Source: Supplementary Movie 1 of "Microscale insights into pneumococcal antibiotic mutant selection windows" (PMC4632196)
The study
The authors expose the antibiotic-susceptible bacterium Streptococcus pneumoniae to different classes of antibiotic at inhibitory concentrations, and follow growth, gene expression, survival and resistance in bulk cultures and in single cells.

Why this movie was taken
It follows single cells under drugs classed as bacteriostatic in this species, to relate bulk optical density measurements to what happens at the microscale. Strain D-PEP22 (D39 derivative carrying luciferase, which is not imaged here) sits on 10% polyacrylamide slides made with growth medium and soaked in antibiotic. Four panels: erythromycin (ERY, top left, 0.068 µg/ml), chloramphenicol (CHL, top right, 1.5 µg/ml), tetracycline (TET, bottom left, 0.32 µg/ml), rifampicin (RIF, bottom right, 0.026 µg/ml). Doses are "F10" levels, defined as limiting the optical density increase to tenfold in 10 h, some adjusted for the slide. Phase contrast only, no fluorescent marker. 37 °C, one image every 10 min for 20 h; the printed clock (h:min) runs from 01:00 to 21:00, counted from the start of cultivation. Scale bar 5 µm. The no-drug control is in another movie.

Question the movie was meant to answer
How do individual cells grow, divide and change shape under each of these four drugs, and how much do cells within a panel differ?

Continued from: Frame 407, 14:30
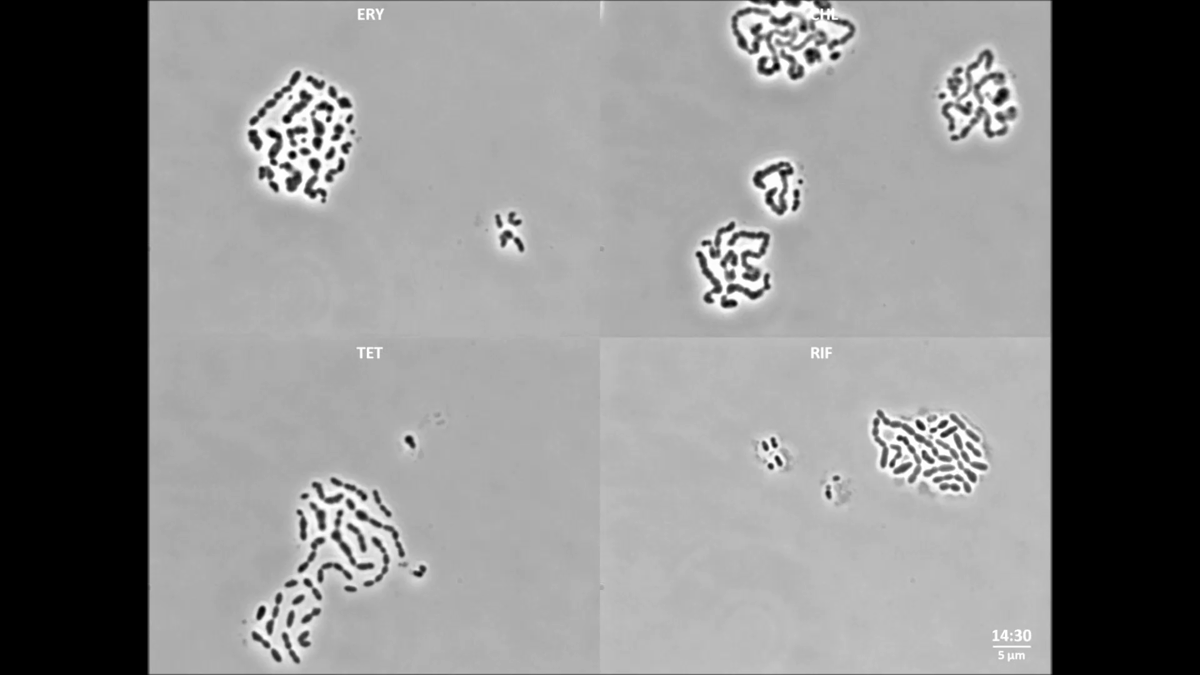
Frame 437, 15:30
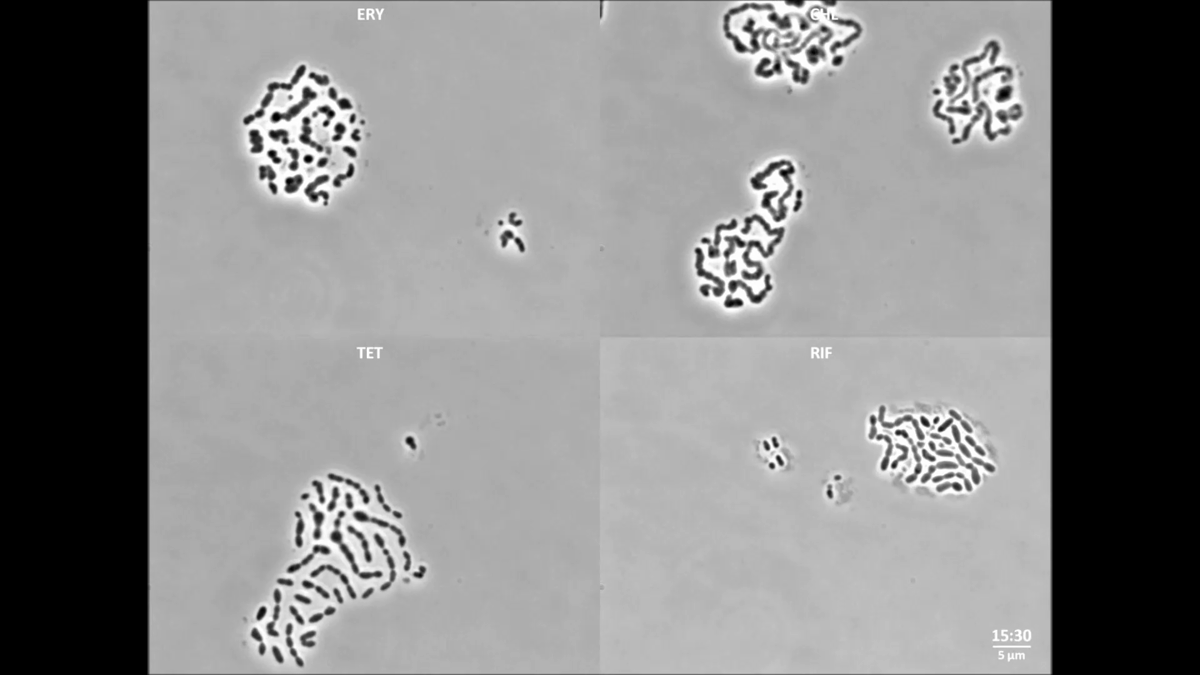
Lysis keeps recurring in the interior of erythromycin's most productive colony, so a growing lineage offers its members no lasting protection. One internal cell fades by 14:40. A larger dark body then loses its dense contents between 15:00 and 15:10, leaving a pale patch ringed by intact cells, while neighbouring chains still lengthen and shift. The stalled small colony loses most of one cell over the same step, keeping only a dense speck. Uneven synthesis of wall-building proteins, or locally released autolysins, could explain these deaths, but the frames cannot distinguish them.

Chloramphenicol's lowest chain bends outward over about half an hour and reaches the once-lagging chain by about 15:00. The movement is stepwise but gradual, so continued elongation of joined cells is enough to explain it. The right chain's dark body stays dense.

Under tetracycline, the two joined colonies fill in their junction as cells elongate and divide, while the lone thick cell persists. Their dark area grows by nearly a fifth in the hour. Rifampicin's right colony gains only about 7%: cells keep lengthening, but pale ghosts collect along its upper edge, so losses offset part of its growth. Its two small groups remain static.

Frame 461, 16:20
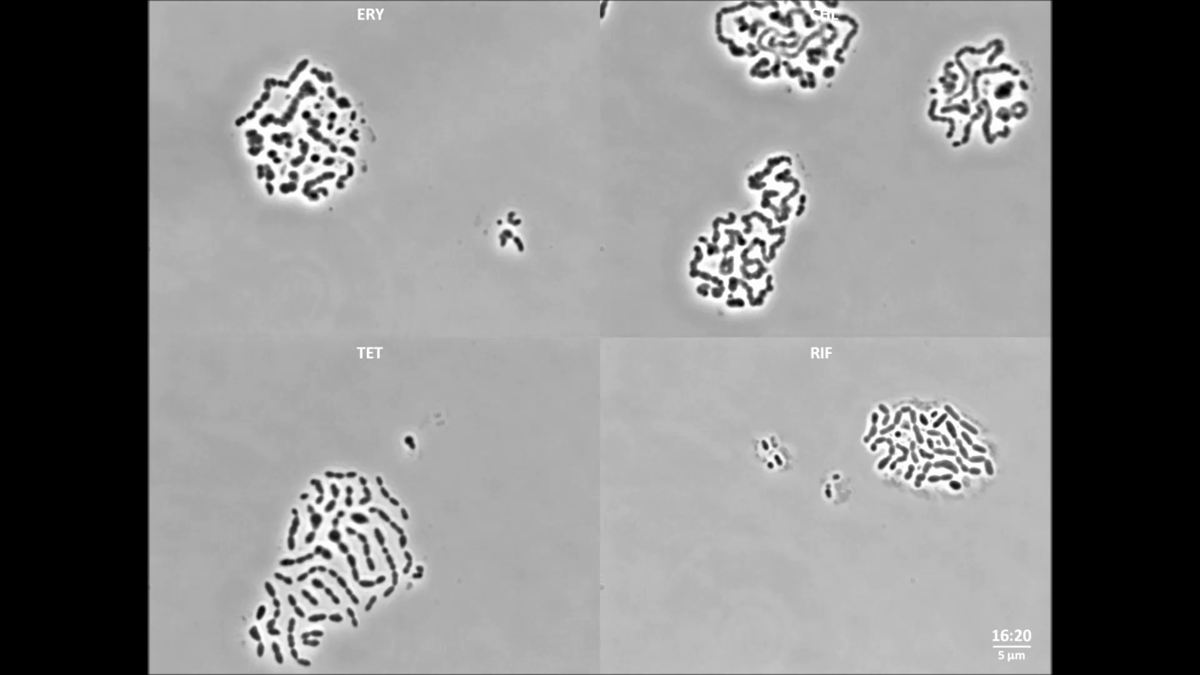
Death keeps opening gaps inside erythromycin's large colony, although the colony as a whole still grows. The pale patch left by the lysed body closes by about 16:00 as surrounding cells shift into it. Several cells there are now reduced to small dense dots among faint debris, and a fresh pale ghost appears at the nearby edge by 16:20. This clustering could reflect autolysins released locally or related cells sharing the same defect. Elsewhere in the colony, the peripheral chain bows further outward, and total dark cell area rises by about a tenth over these 50 min.

One cell of rifampicin's static left group begins to empty at about 16:00 and is a faint outline by 16:20, while the cell beside it stays dense. Its right colony gains little area: one interior region opens around a dense speck, probably another lysis, while a thick, dark cell sits at the lower edge.

Tetracycline's merged colonies keep spreading, with clearer constrictions, yet a few central cells are conspicuously thick, suggesting delayed septation within a productive lineage. Chloramphenicol's colonies expand as joined, folded chains, the right one fastest, gaining over a quarter in area around its dense dark body.

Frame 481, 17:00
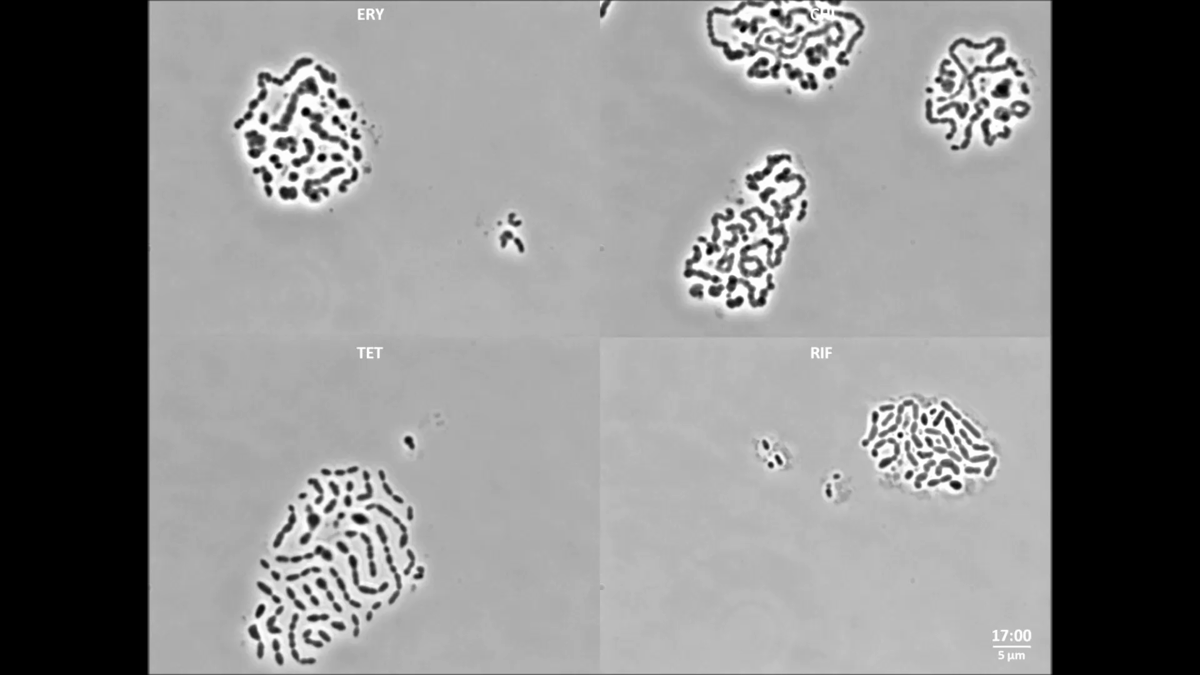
Synchrony is absent even inside the productive families, and tetracycline now shows this most clearly. One of the thick central cells noted at 16:20 loses its dense contents between 16:40 and 16:50, leaving a pale patch and small dark specks, while another thick cell nearby stays dense. Surrounding chains keep lengthening and constricting, and the colony spreads outward. Delayed septation probably exposed that cell to unbalanced wall cutting, but its neighbour shows that thickening doesn't set the time of death.

Erythromycin's losses spread to another part of its large colony. Over the same ten minutes, a short chain loses its middle, leaving a separate dense cell and a faint smear in the adjacent gap. Autolysin acting on a weakened wall is one explanation.

Chloramphenicol's upper chains bow outward and a loop in the right colony widens. The dark body there stays dense but now has several lobes, so it is probably a compact clump of thick, overlapping cells rather than one swollen cell. Under rifampicin, the right colony resumes expansion, gaining about 8% in 40 min despite its ghosts, nearly the pace of erythromycin's. The left group's fading cell is gone, leaving three dense cells.

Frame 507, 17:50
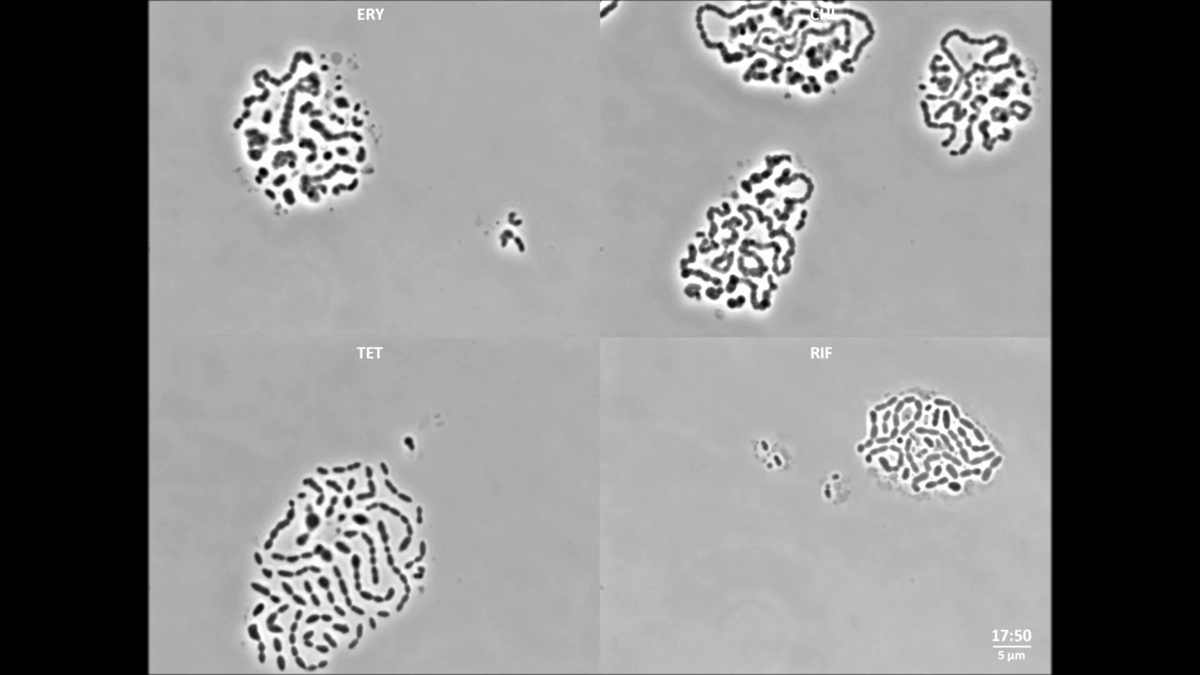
Chloramphenicol's dark, lobed body thins but does not burst. It is very dense until 17:20, then loses less than a tenth of its total darkness by 17:30. Its separate lobes become visible, and one stays as dark as before. No ghost covers its outline, so part of the clump may have emptied, or overlapping cells may have settled into a flatter layer. The chains around it stay intact and keep lengthening. Elsewhere under this drug, the upper colony's outer chain bows further out and the once-lagging chain opens into a rounded loop, so growth and chaining continue.

Erythromycin's large colony is losing cells at its rim. Debris appears along its lower edge from 17:10, and by 17:50 the chain on the opposite side has broken into dense dots and pale round remnants. Inner chains still shift and extend, but this is one of its slowest intervals, with a net gain of only about 6% in 50 min.

Tetracycline's merged colonies spread as their chains lengthen, and the surviving thick central cells stay dense. Rifampicin's right colony gains about 8% within its fringe of ghosts by 17:40; a brief paling of all its cells at 17:50 is probably focus.

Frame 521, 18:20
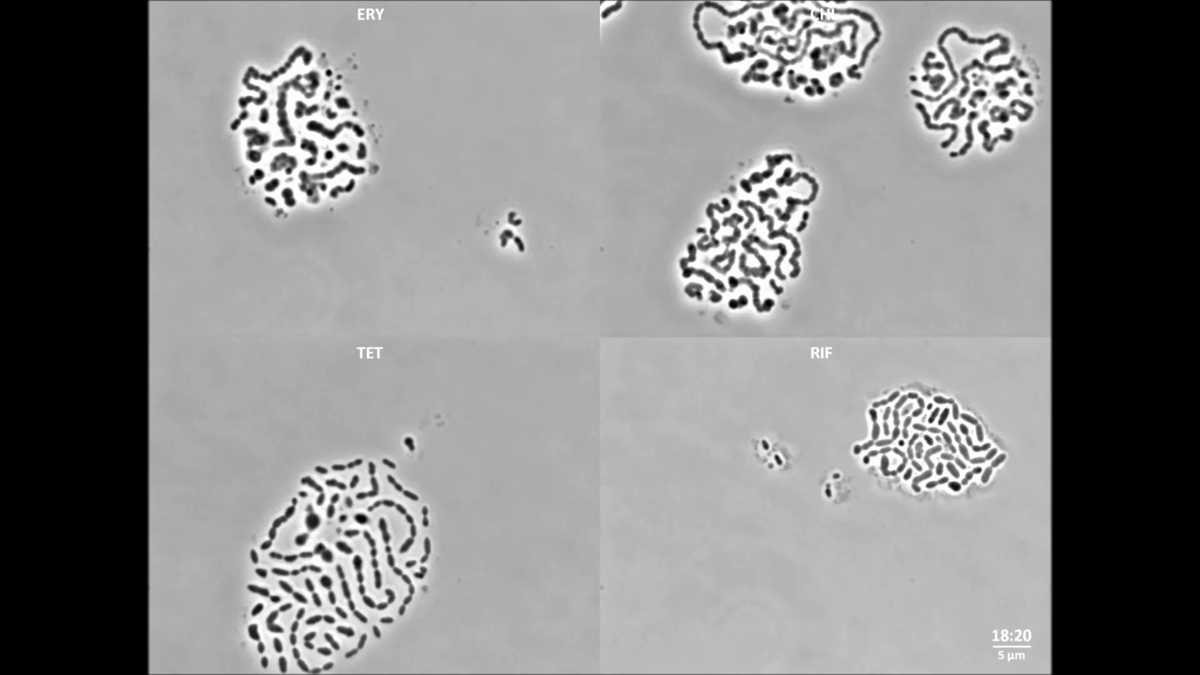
Slow growth and scattered death continue in the established lineages without any general collapse. Chloramphenicol's right colony pushes outward on the side away from its debris, mostly between 18:00 and 18:20, as its still-joined chains extend. The lobed body inside it thins further, while the chains beside it stay intact. In the lowest colony, a chain at the far edge is interrupted by 18:00, leaving a short detached piece and faint debris, probably a small local lysis rather than clean daughter separation.

Erythromycin's long inner chain bends and extends while the upper peripheral chain advances, and an older ghost outside the rim fades, suggesting that its remaining envelope is breaking down or dispersing. Under tetracycline, an ordinary-sized cell near the thick central ones pales between 18:10 and 18:20, so lysis isn't confined to swollen cells; the surrounding chains keep lengthening.

Rifampicin's right colony spreads by nearly a tenth, its thick edge cell still intact, while a small round remnant in the left group loses density. Erythromycin's small group and tetracycline's lone cell remain unchanged, so density alone cannot show whether they are viable.

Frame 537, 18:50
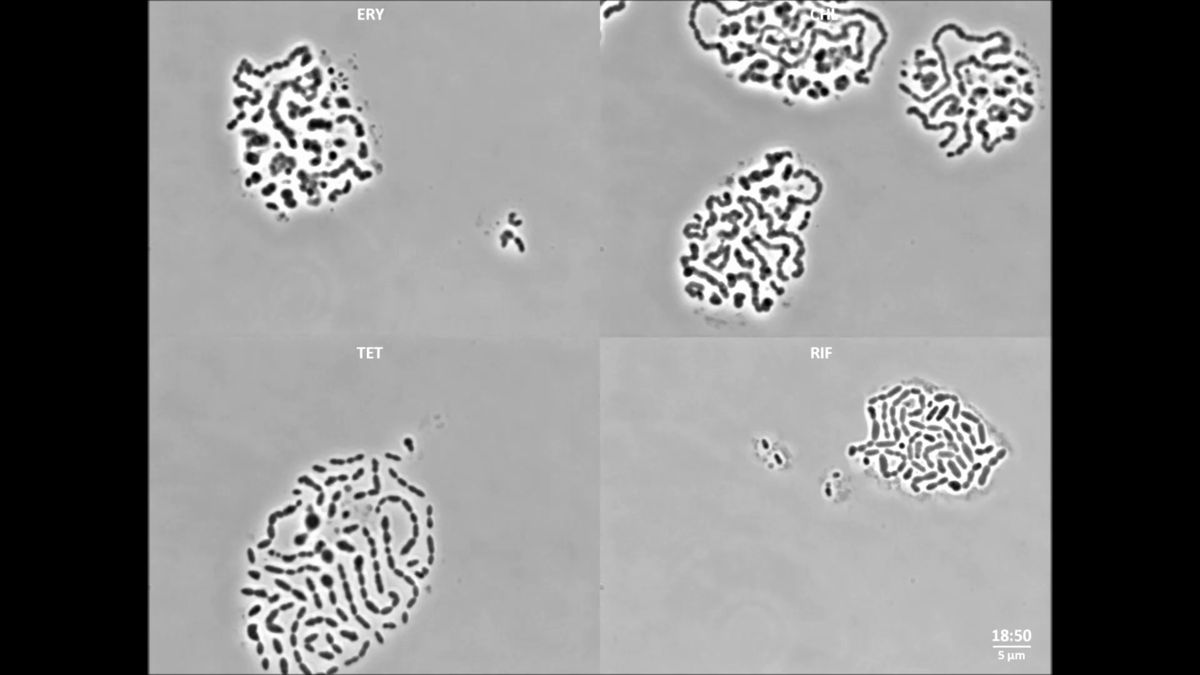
Sudden lysis is still removing single cells from lineages that are otherwise growing, and two drugs show it within the same ten minutes. Under tetracycline, one of the thick central cells loses its dense contents between 18:30 and 18:40, leaving a pale patch with small specks. The thick cells nearby stay dense and the surrounding chains remain intact, so this again looks like failure of an individual, septation-delayed cell rather than a spreading wave.

Under erythromycin, a wavy chain loses its middle over that same step, leaving a short, thick dense segment on one side, an arc of cells at the rim on the other, and faint round remnants between. Linked sisters thus differ in fate, perhaps through unequal wall damage or synthesis. The long inner chain meanwhile loses its hooked end between 18:20 and 18:30, leaving one small dense dot, while the rest of the chain stays joined and bends.

Chloramphenicol's chains push further outward, still joined, and the lobed body resolves into separate dense cells beside a pale smear, so part of it did empty. Rifampicin's right colony extends by about 6%, mainly at its pointed end, and a round remnant in its left group pales. Erythromycin's small group and tetracycline's lone cell are unchanged.

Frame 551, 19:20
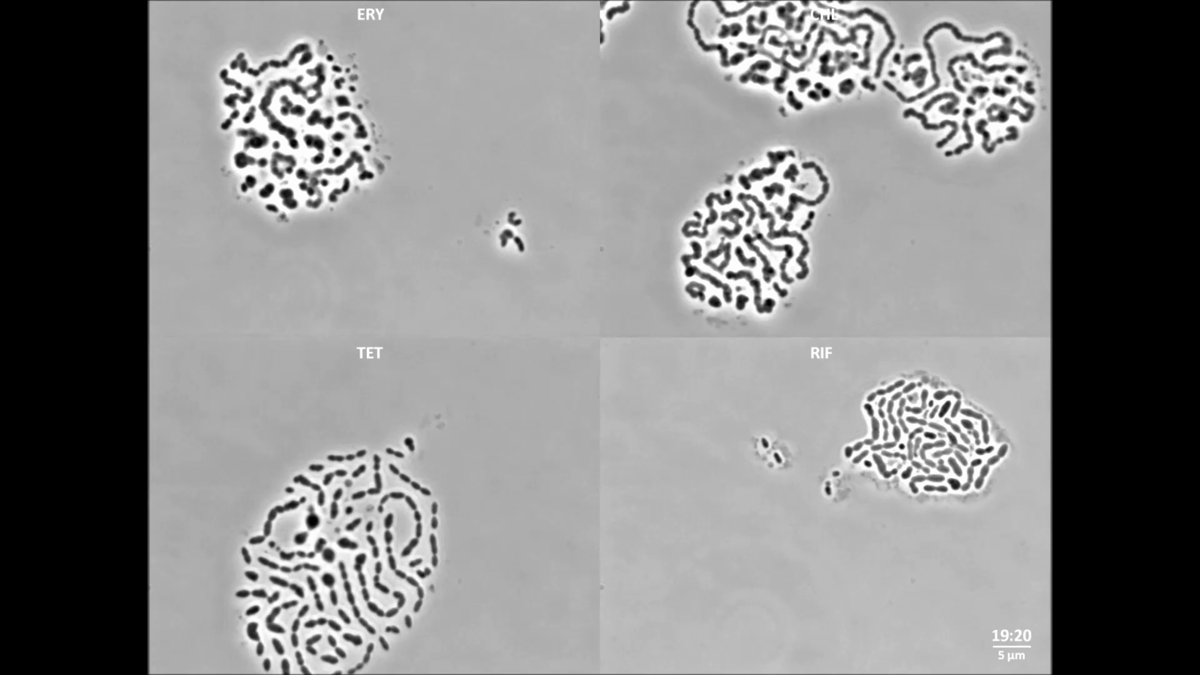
Mechanical release produces the most sudden change of this half hour, under chloramphenicol. There, the right colony's inner flank slides outward between 19:00 and 19:10 and meets the upper colony's peripheral chain, carrying joined cells with it. The upper colony's lower edge also pushes out over that step. Growth at these rates could not bridge such a gap in ten minutes, so slowly accumulated compression probably overcame friction with the gel. Because daughters stay joined, each chain can store strain and move as a unit. The lowest colony's loop widens more gradually, consistent with continued elongation.

Erythromycin's upper peripheral chain advances outward, mainly after 19:00, loosening the interior as the long inner chain shifts. The colony's footprint grows by about 10%, and its dark cell area by about 13%, so the expansion includes added biomass as well as rearrangement.

Tetracycline's colony edge creeps closer to the lone thick cell, while its thick central cells stay dense; the latest lysis has not visibly spread to them. Rifampicin's right colony spreads by about 8%, chiefly by outward bowing of its rim chains, while its two small groups do not grow.

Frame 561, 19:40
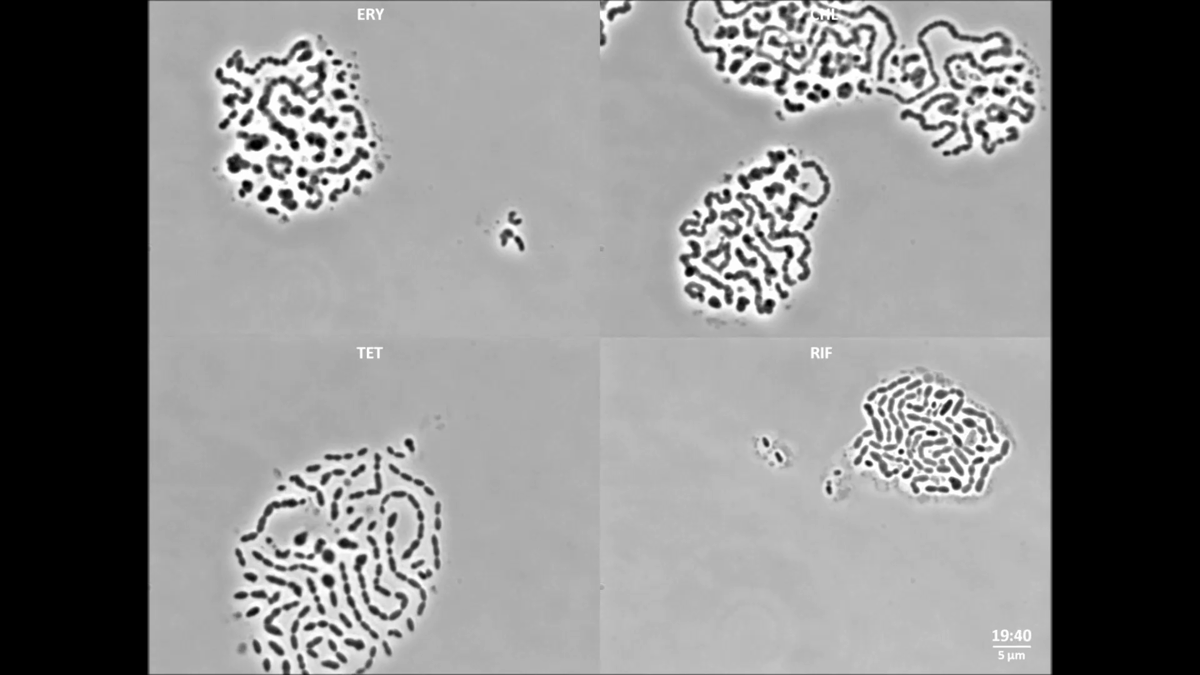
Tetracycline's thickened cells are still failing one by one, now at the colony's rim as well as inside it. A thick cell on the outer flank loses its dense contents by 19:30 and leaves a pale ghost. The large, rounded central cell stays dense at 19:30 but is gone by 19:40, while the thick cells beside it remain. The adjacent curved chain opens outward over that last step, perhaps because the burst cell no longer props or holds it in place. Its members stay dense, again suggesting a failure of individual walls, although released autolysins cannot be excluded.

Rifampicin's right colony loses cells too. The thick cell at its protruding tip, facing the small remnants, turns into pale debris between 19:30 and 19:40, and an interior cell has also become a pale outline. The thick, dark cell at its lower edge survives, and growth elsewhere more than covers these losses, so the colony still gains about 4% in 20 min.

Erythromycin's flank and chloramphenicol's chains shift outward slightly, with no comparably clear lysis. Rifampicin's left group keeps two dense cells beside a nearly faded remnant; erythromycin's small group and tetracycline's lone cell are unchanged.

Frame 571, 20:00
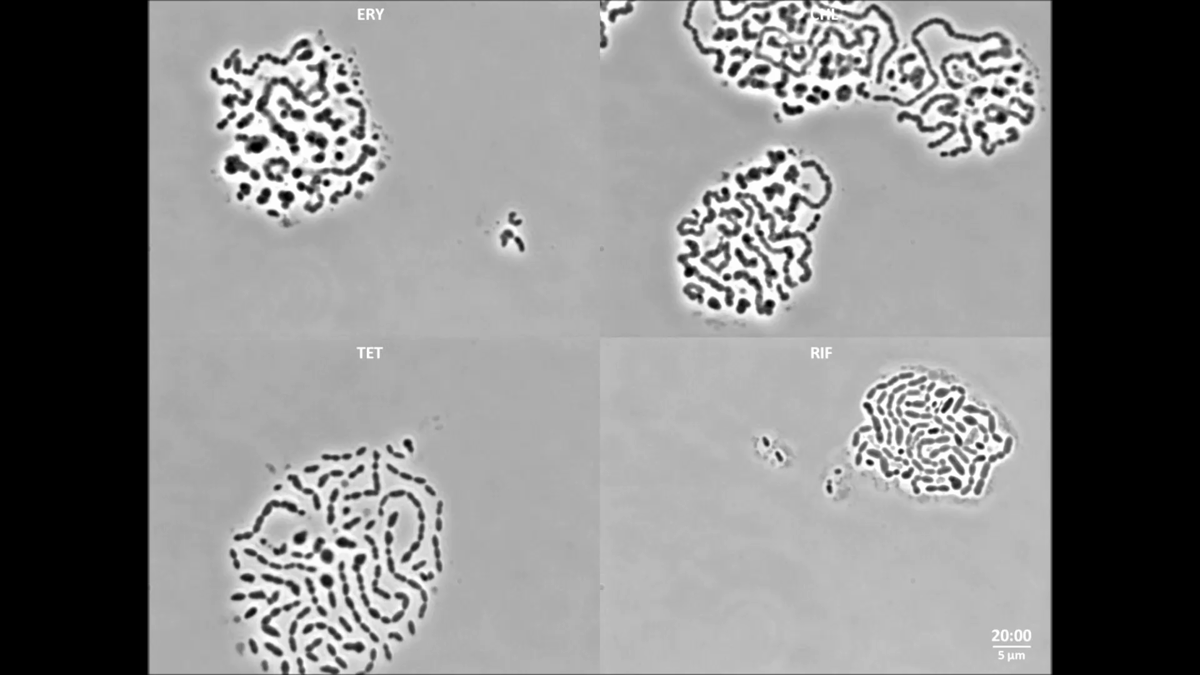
Growth still outpaces death in every panel, although each step now brings mainly small local adjustments. Dark cell area rises by about 6% under tetracycline and chloramphenicol, 4% under erythromycin and 2% under rifampicin in these 20 min, so losses of single cells barely dent the total. In erythromycin's large colony, the chains on one flank push slightly further outward, and a long rim chain straightens and extends. At the lower edge, one cell paler than its partner at 19:40 is reduced to faint debris by 20:00, while the partner stays dense. That is another case of adjacent cells meeting different fates.

Tetracycline's curved chain keeps bending around the space left by the burst cell. Its members and the remaining thick central cells stay dense, so that lysis has not visibly spread. Chloramphenicol's joined chains widen their loops only slightly, with no clear new lysis.

Rifampicin's right colony spreads a little at its rim, and its thick, dark lower cell remains intact. In its left group the last trace of a faded remnant goes, leaving two dense cells that neither grow nor lyse.

